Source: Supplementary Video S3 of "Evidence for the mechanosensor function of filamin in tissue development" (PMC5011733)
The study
The authors alter the mechanosensor region (MSR) of Cheerio, the Drosophila filamin, at its own gene locus so that it needs less force (open) or more force (closed) to open, or is deleted, and test what this does in egg development.

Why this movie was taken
It is one of four matching photobleaching (FRAP) movies: wild type, open MSR, closed MSR and deleted MSR. This one is the closed MSR, from a homozygous fly; the masking strands were replaced with a tighter-binding sequence. The grey signal is GFP-tagged Cheerio in a ring canal of a living, cultured egg chamber (stage 4 in the FRAP analysis). Single panel; each frame is a maximum intensity projection of a confocal z-stack (8 µm range, 0.23 µm steps). A small sector of the ring was bleached with a 405 nm laser after the first frame. Frames are 30 s apart, with a printed clock from -30 s to 900 s. No scale bar.

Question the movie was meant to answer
Does fluorescence return to the bleached part of the ring within 15 min, and if so how much and how fast?

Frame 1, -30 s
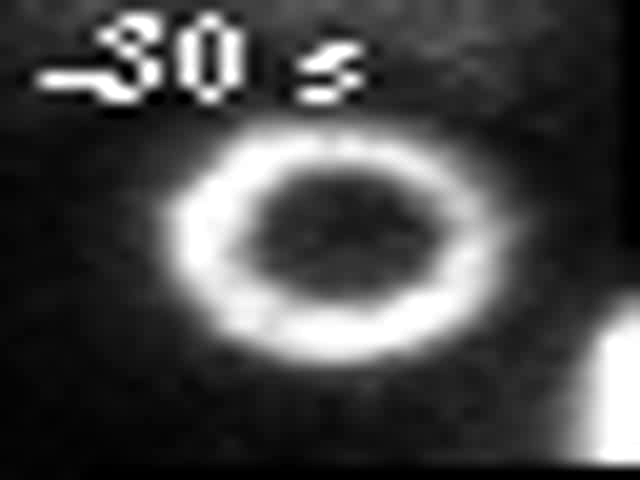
Filamin (Cheerio) is concentrated in the rim of a ring canal, a stable cytoplasmic bridge left by incomplete cytokinesis between sister germline cells. In the Drosophila egg chamber, such canals link fifteen nurse cells and the oocyte, letting them share cytoplasm. Work elsewhere shows that filamin dimers crosslink the actin filaments lining the canal and help anchor them to the membrane as the canal grows. Pulling on filamin is thought to peel masking strands off binding sites in its MSR, exposing them to partner proteins. Here those strands bind more tightly, so the sites should open less readily.

Before bleaching, the closed-MSR filamin forms an unbroken ring around a dim lumen, with little signal in the surrounding cytoplasm. Easy MSR opening is therefore not required for filamin to accumulate here, though one frame cannot show whether its amount is normal. The rim is near saturation, so small differences around it say little. The bright structure at the edge of the field is probably another filamin-rich site, perhaps a second canal.

Bleaching one sector will test whether its filamin is replaced, by exchange with the cytoplasm or by movement along the rim, or stays bound for the 15 minutes.

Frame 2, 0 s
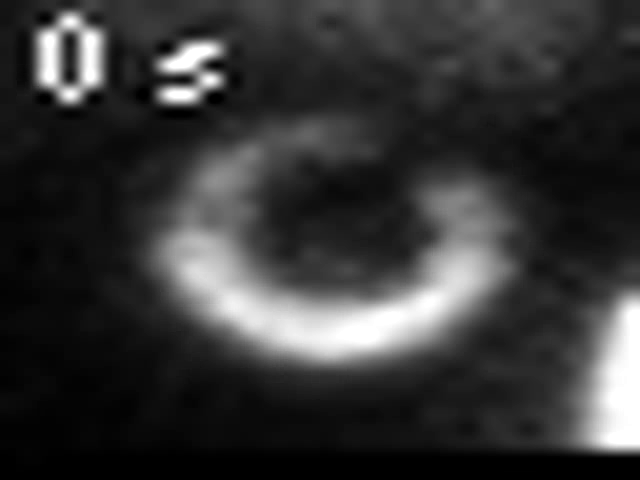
The filamin in one part of the rim has lost its fluorescence, but probably not its place: the laser destroys GFP, and the darkened Cheerio molecules should still be crosslinking actin there. The rest of the canal keeps its shape and position, with no sign that the ring has snapped or recoiled. One short stretch is now almost as dark as the cytoplasm, while a longer neighbouring arc is only partly dimmed, probably because the laser bleached it less strongly.

The opposite arc remains bright, with a fairly distinct step where it meets the dimmed part. Labelled filamin therefore has not evened out around the rim by the time of this image, which argues against very fast sliding along it but says nothing yet about slower exchange. That arc also looks somewhat dimmer than before, probably from stray bleaching, so later recovery should be judged against both it and this residual signal. Any refilling would have to bring in unbleached filamin.

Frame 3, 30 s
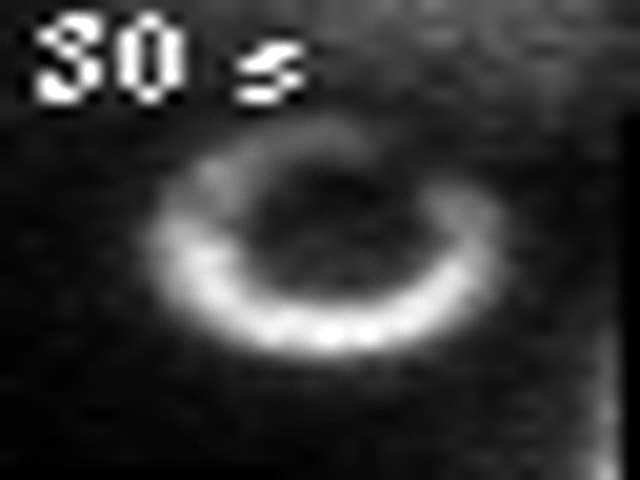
Thirty seconds after bleaching, the closed-MSR filamin has not visibly been replaced. The darkest stretch of rim is still close to cytoplasmic level, and the neighbouring arc remains only partly dimmed, with no gain beyond frame-to-frame variation. A freely diffusing protein would be expected to refill so small a gap within seconds, so most of the filamin here is probably held by the actin and membrane of the canal. The low cytoplasmic signal also suggests a small pool of unbleached replacements, which could slow recovery even if bound molecules do let go.

The bright arc still ends in much the same places and has not spread into the gap, extending the earlier evidence against rapid sliding along the rim. Half a minute cannot exclude exchange over minutes.

The canal stays open and similar in shape. The apparent fading of the neighbouring filamin-rich structure is probably not protein loss: the blank margin now at that edge suggests the image was shifted during alignment, cutting most of it off.

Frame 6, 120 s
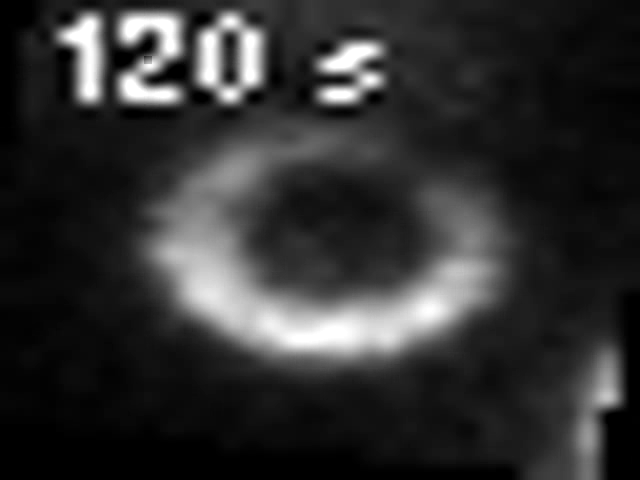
Over these 90 s the closed-MSR filamin shows at most the start of replacement. The stretch of rim that was almost as dark as the cytoplasm now carries a faint signal, first noticeable at about 90 s, so the gap looks partly bridged though still far below the unbleached arc. The diffuse haze outside the canal faded meanwhile, so it does not explain the gain. A small fraction of darkened Cheerio may be letting go of actin and being replaced by fluorescent molecules, while most stays bound.

The step between bright and dimmed arcs has also softened, and the bright arc's ends are duller. Slow local movement along the rim could do this, as could loss of labelled filamin through exchange. However, the rim's edges have become ragged, suggesting that the sample moved during the z-stack; blur or a slight tilt of the canal could mimic both changes. The canal stays open at roughly the same size, so the ring itself is not closing the gap by contracting.

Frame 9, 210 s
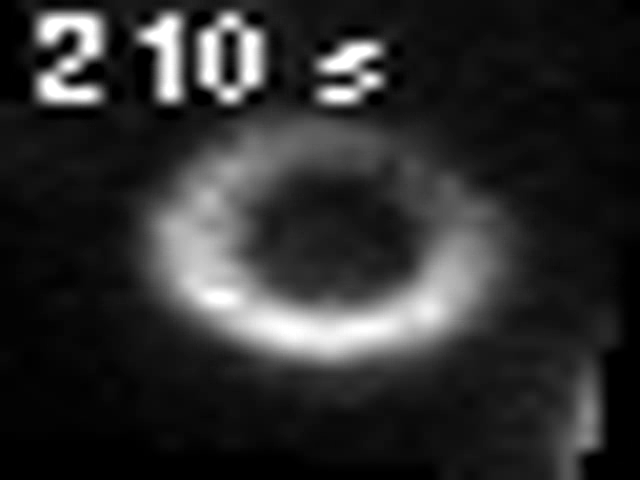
The closed-MSR filamin is being replaced, slowly and so far only in part. The stretch that was almost black after bleaching is now bridged by a weak band of Cheerio, apart from a small dark notch. It has risen at each step of this interval, by about a quarter in all, which makes real turnover more likely than flicker. The partly dimmed arc beside it has gained too, by roughly 15%, so it stays ahead of the deeply bleached stretch, and both remain below the unbleached side. Some bleached molecules have probably let go and been replaced, plausibly because filamin grips actin through a separate domain outside the MSR.

The source remains unclear: the cytoplasm stays dark, yet even a sparse pool could supply the rim by diffusion. The gap does not fill as a bright front advancing from its ends. The step between arcs sharpened again at 180 s before turning patchy, so its softening at 120 s was probably largely motion or tilt, not filamin spreading along the rim. The canal itself remains open and stable.

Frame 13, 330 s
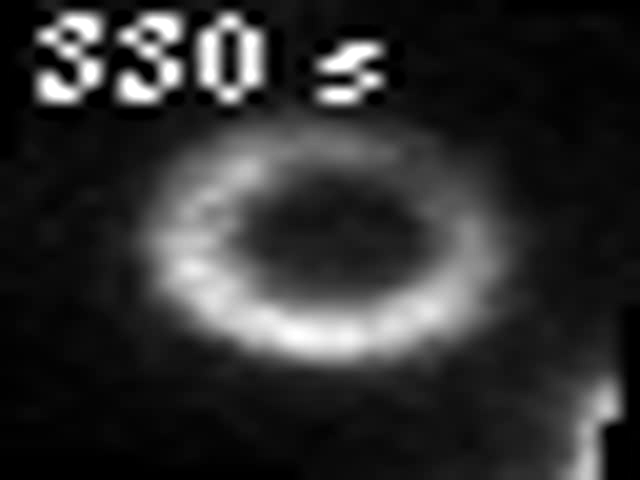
The closed-MSR filamin keeps turning over, and the gap in the rim is gradually refilling. The small dark notch has gone, so weak Cheerio signal now runs through the whole bleached stretch, about a sixth brighter than at 210 s. The partly dimmed arc gains at a similar pace, and does so along its whole length. The most deeply bleached stretch still lags well behind, at only about a third of the unbleached arc's brightness.

Some bound Cheerio is therefore being replaced over minutes even though its MSR resists opening, while much of the bleached pool has yet to exchange. A gain spread over the whole bleached region, with no front advancing from the unbleached rim, is what release and rebinding from a shared pool would give. Short-range movement along the rim is not excluded, because the end of the unbleached side next to the gap has dulled since bleaching.

The unbleached arc looks slightly less intense, from loss of labelled filamin or imaging bleaching, so part of the shrinking contrast is not recovery. The canal stays open at a similar size.

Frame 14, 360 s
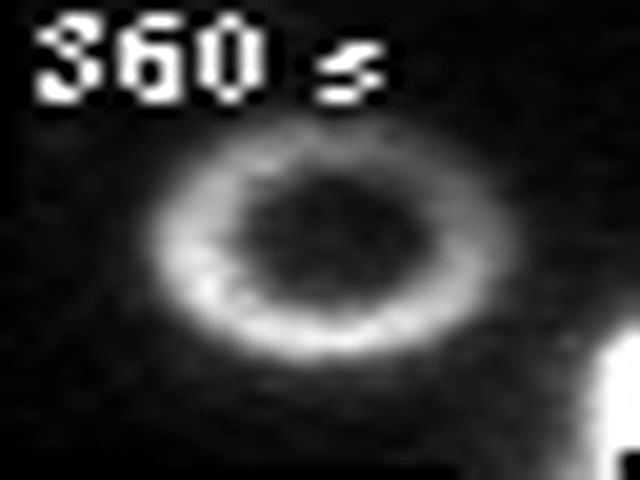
Over these 30 s the closed-MSR filamin shows no clear further step in replacement. The most deeply bleached stretch of rim carries a slightly more even Cheerio signal but remains well below the unbleached arc, and the difference is no larger than earlier frame-to-frame variation. This fits slow turnover, with most of the darkened filamin probably still bound to the canal's actin.

The bright patches in the partly dimmed arc have blended into a smoother band. They were therefore probably noise or slight motion rather than lasting clusters of newly bound filamin, which weakens the case for local spread from the unbleached rim. That rim still grades into the dimmed region without an advancing front.

The neighbouring filamin-rich structure is again intensely bright as more of it enters the field, supporting the earlier view that its fading was cropping, not protein loss. The canal stays open at about the same size.

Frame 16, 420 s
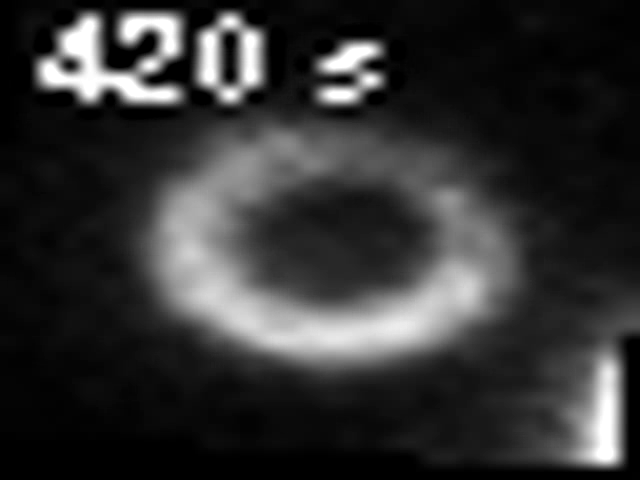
The closed-MSR filamin holds about the same level of replacement over this minute. The most deeply bleached stretch of rim keeps a weak, continuous Cheerio signal at somewhat over a third of the unbleached arc. It is slightly brighter at 390 and 420 s than at 360 s, but by no more than the usual variation, and at 420 s it is uneven, with one small brighter patch at its inner edge. A single-frame patch like this is more likely noise or slight motion than a cluster of newly bound filamin. Some mobile filamin has exchanged, and the rest of the darkened Cheerio is still bound to the canal's actin or has yet to let go. One minute is too short to say that recovery has stopped, because a slow continuing gain would hide within this variation.

The unbleached arc, brighter and patchier at 390 s, is now smoother and less intense, so the slightly smaller contrast across the ring is not good evidence of refilling. Its end next to the deeply bleached stretch looks blunt again rather than graded, so there is still no sign of filamin spreading steadily along the rim. The canal remains open at a similar size.

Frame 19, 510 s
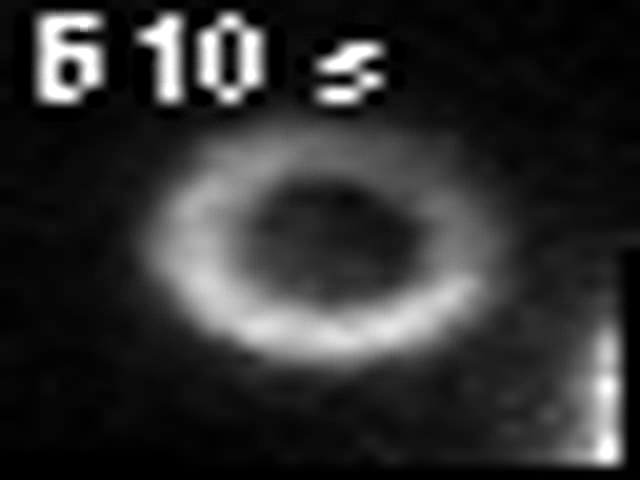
The closed-MSR filamin shows little further replacement over these 90 s, so any exchange still under way is slow. The most deeply bleached stretch of rim keeps a weak, continuous Cheerio signal, slightly more even than before but still far below the unbleached arc. The small patch at its inner edge was gone by 450 s, which supports reading it as noise or motion rather than a cluster of newly bound filamin.

The unbleached arc still ends in a clear step next to the deeply bleached stretch, in nearly the same place, more than eight minutes after bleaching. Filamin free to slide along the rim should have blurred that boundary by now, so most of it is probably held locally by the canal's actin. On the other side the bright arc grades smoothly into the partly dimmed one, without an advancing front.

The bleached side of the rim looks broader and softer at 510 s, more likely from blur or tilt than from the canal wall thickening. The canal stays open.

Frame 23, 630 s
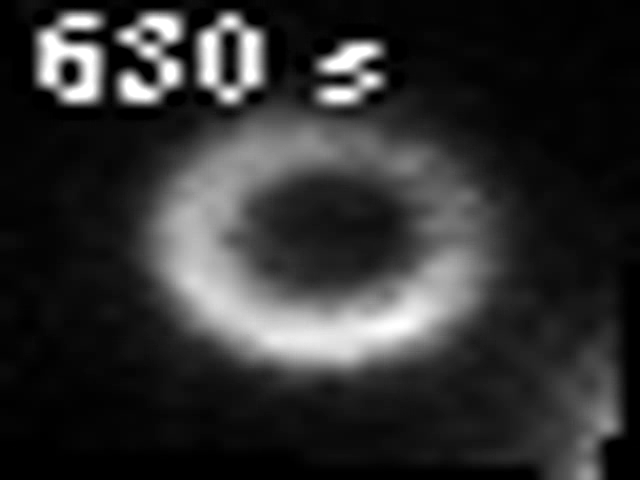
The closed-MSR filamin is still being replaced more than ten minutes after bleaching. The most deeply bleached stretch held its level through 540 s, then brightened through 570, 600 and 630 s to about a fifth above its 510 s value, higher than in any earlier frame. The unbleached arc also looks a little brighter at 630 s, but by less, so the stretch gains on it and now reaches a little over 40% of its brightness. The pause before this was therefore not a final plateau: bound Cheerio goes on letting go and being replaced, slowly, while a large share of the darkened molecules is still in place.

The unbleached arc still ends in a step beside that stretch. The step looks more graded at 600 s but is about as steep at 630 s as at 510 s, so this interval shows no lasting spread of labelled filamin across the boundary. The rim's texture and apparent width vary from frame to frame, probably through slight motion or tilt. The canal stays open, with no sign of constriction.

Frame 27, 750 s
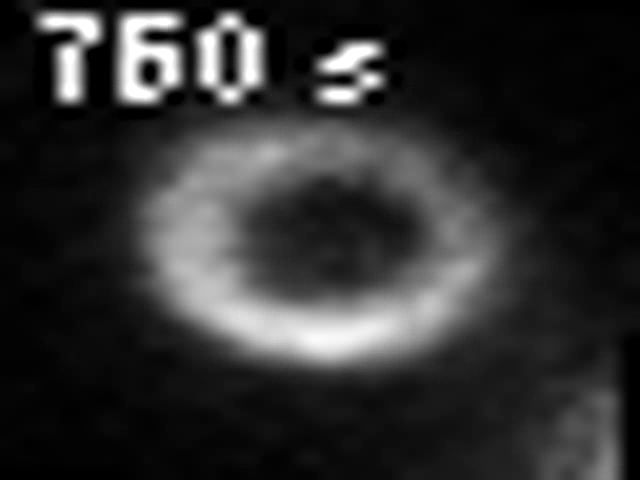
The closed-MSR filamin gains a little more and then levels off. The most deeply bleached stretch goes on brightening through 660 and 690 s, when its Cheerio signal is smooth and stronger than in any earlier frame, and then holds near that level at 720 and 750 s. It now stands at nearly half the brightness of the unbleached arc. The rise seen by 630 s was therefore real refilling, and the exchanging pool may now be close to used up, or its last part too slow to separate from noise. A large share of the darkened Cheerio is probably still bound to the canal's actin.

The boundary between that stretch and the unbleached arc is more graded from 690 s, with the strongest signal now centred in the middle of the arc. This fits slow local exchange, with labelled filamin leaving the arc's ends or rebinding nearby. A tilt remains possible, because the canal looks flatter at 750 s than at 690 s. For the same reason, the brighter patch in the partly dimmed arc at 750 s is not firm recovery. The canal remains open.

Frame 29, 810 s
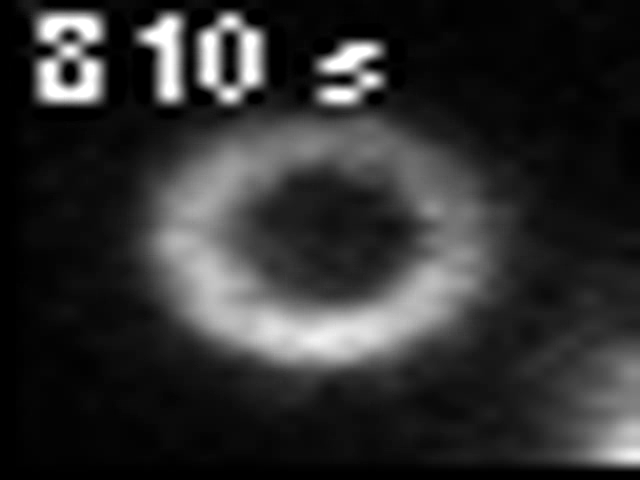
The closed-MSR filamin shows no clear further replacement over this minute, so the near-plateau holds more than thirteen minutes after bleaching. The most deeply bleached stretch of rim still carries a weak, continuous Cheerio signal, well below the unbleached arc. The brighter patch in the partly dimmed arc at 750 s has gone, so it was not recovery. Some filamin has evidently exchanged, while much of the darkened pool probably remains bound to the canal's actin.

The canal is rounder again at 780 and 810 s, so its flattening at 750 s was probably a passing tilt or motion, not a lasting change in the ring. The graded boundary between the unbleached arc and the deeply bleached stretch survives this return. That weakens tilt as its explanation and modestly favours slow local exchange, whether by movement along the rim or by release and rebinding nearby. The unbleached arc is slightly less intense at 810 s, so the reduced contrast is not by itself refilling.

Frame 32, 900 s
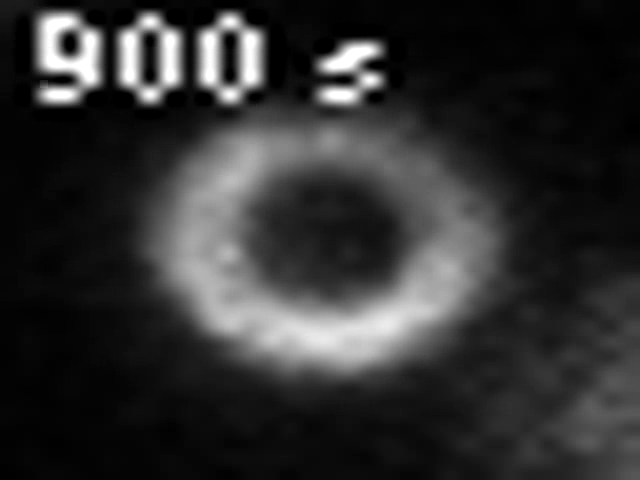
After 15 minutes, the closed-MSR filamin has been only partly replaced. The most deeply bleached stretch of rim carries a continuous Cheerio signal at nearly half the brightness of the unbleached arc, against about a tenth just after bleaching. About half of this visible return came in the first five minutes and the rest by about 690 s, with no further trend since. That pattern suggests a sizeable pool that exchanges over minutes, with the remaining darkened filamin still bound to canal actin. The fading unbleached arc narrows the contrast, so the recovered fraction needs corrected measurements, and any effect of the closed MSR needs the matching genotypes.

The last interval adds little: the rim's speckle at 900 s repeats that at 870 s, so the two are almost certainly one image, slightly shifted, and the last independent time point is 870 s. The canal flattens at 840 s, when the step at the end of the unbleached arc looks sharper again, then rounds up at 870 s. The graded boundary was thus partly a matter of tilt or motion. The neighbouring filamin-rich structure is dim at 840 s without a blank margin, so cropping alone cannot explain its fading; motion out of the imaged depth is likely too.

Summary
Ring canals are stable bridges through which germline sister cells share cytoplasm. In other work, filamin (Cheerio) crosslinks the actin lining them. Here closed-MSR Cheerio formed a continuous rim before bleaching (-30 s), so easy MSR opening is not needed for it to accumulate. At 0 s the laser left one stretch nearly as dark as the cytoplasm and dimmed a neighbouring arc. At 30 s there was no clear return, so most filamin was not freely diffusing. A faint signal appeared at about 90–120 s, bridged the gap by 210–330 s, paused at about 390–540 s, rose again to about 690 s and then held. The bleached stretch went from about a tenth to nearly half of the unbleached arc's brightness. The likely picture is a sizeable pool that releases and is replaced over minutes, with the remaining darkened filamin still bound to actin. The canal stayed open throughout, so its filamin can partly turn over without visible loss of the ring.

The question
Answered for this canal, with rough numbers. Fluorescence does return within 15 min, but incompletely: about 40–50% of the loss is regained, and half of that gain takes roughly 4–5 min. About half came by 330 s and the rest by 690 s. The numbers are rough because the prebleach rim is near saturation, the unbleached arc fades by about 10%, and the canal moves or tilts. The 900 s image repeats 870 s. Measured the same way, the matching single movies regain about a fifth (wild type), about a tenth (open MSR) and about 60% (deleted MSR). This closed-MSR canal therefore turns over more than the wild-type example, and much more than the open one. Several canals per genotype are needed to make this firm.

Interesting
First, the order open, wild type, closed, deleted runs from most firmly held to most exchangeable filamin. Partners that bind the opened MSR may help hold Cheerio at the canal, with the closed MSR exposing those sites less often. Confidence is moderate for the order and low for the cause, since there is one canal of each and their bleached areas differ. Test whether lowering myosin activity makes wild-type filamin recover like closed, while open stays held.

Second, the end of the unbleached side next to the gap dulled in the first minutes, and the summed signal of the rim rose by only a few percent as the gap filled. Filamin may be redistributed around the rim, or swapped through a sparse cytoplasmic pool while imaging fades the rest. Confidence is low to moderate, since tilt changes the boundary too: it was graded at 690–810 s but sharper at 840 s. Compare narrow, wide and whole-ring bleaches: lateral supply predicts slower recovery in wider gaps and little after whole-ring bleaching.

Third, the partly dimmed arc stopped gaining by about 330 s, while the most deeply bleached stretch went on to about 690 s. Stretches nearer the unbleached rim may be supplied sooner. Confidence is low, because the two started from different levels. Bleach several sectors of one canal to equal depth and compare their timing.

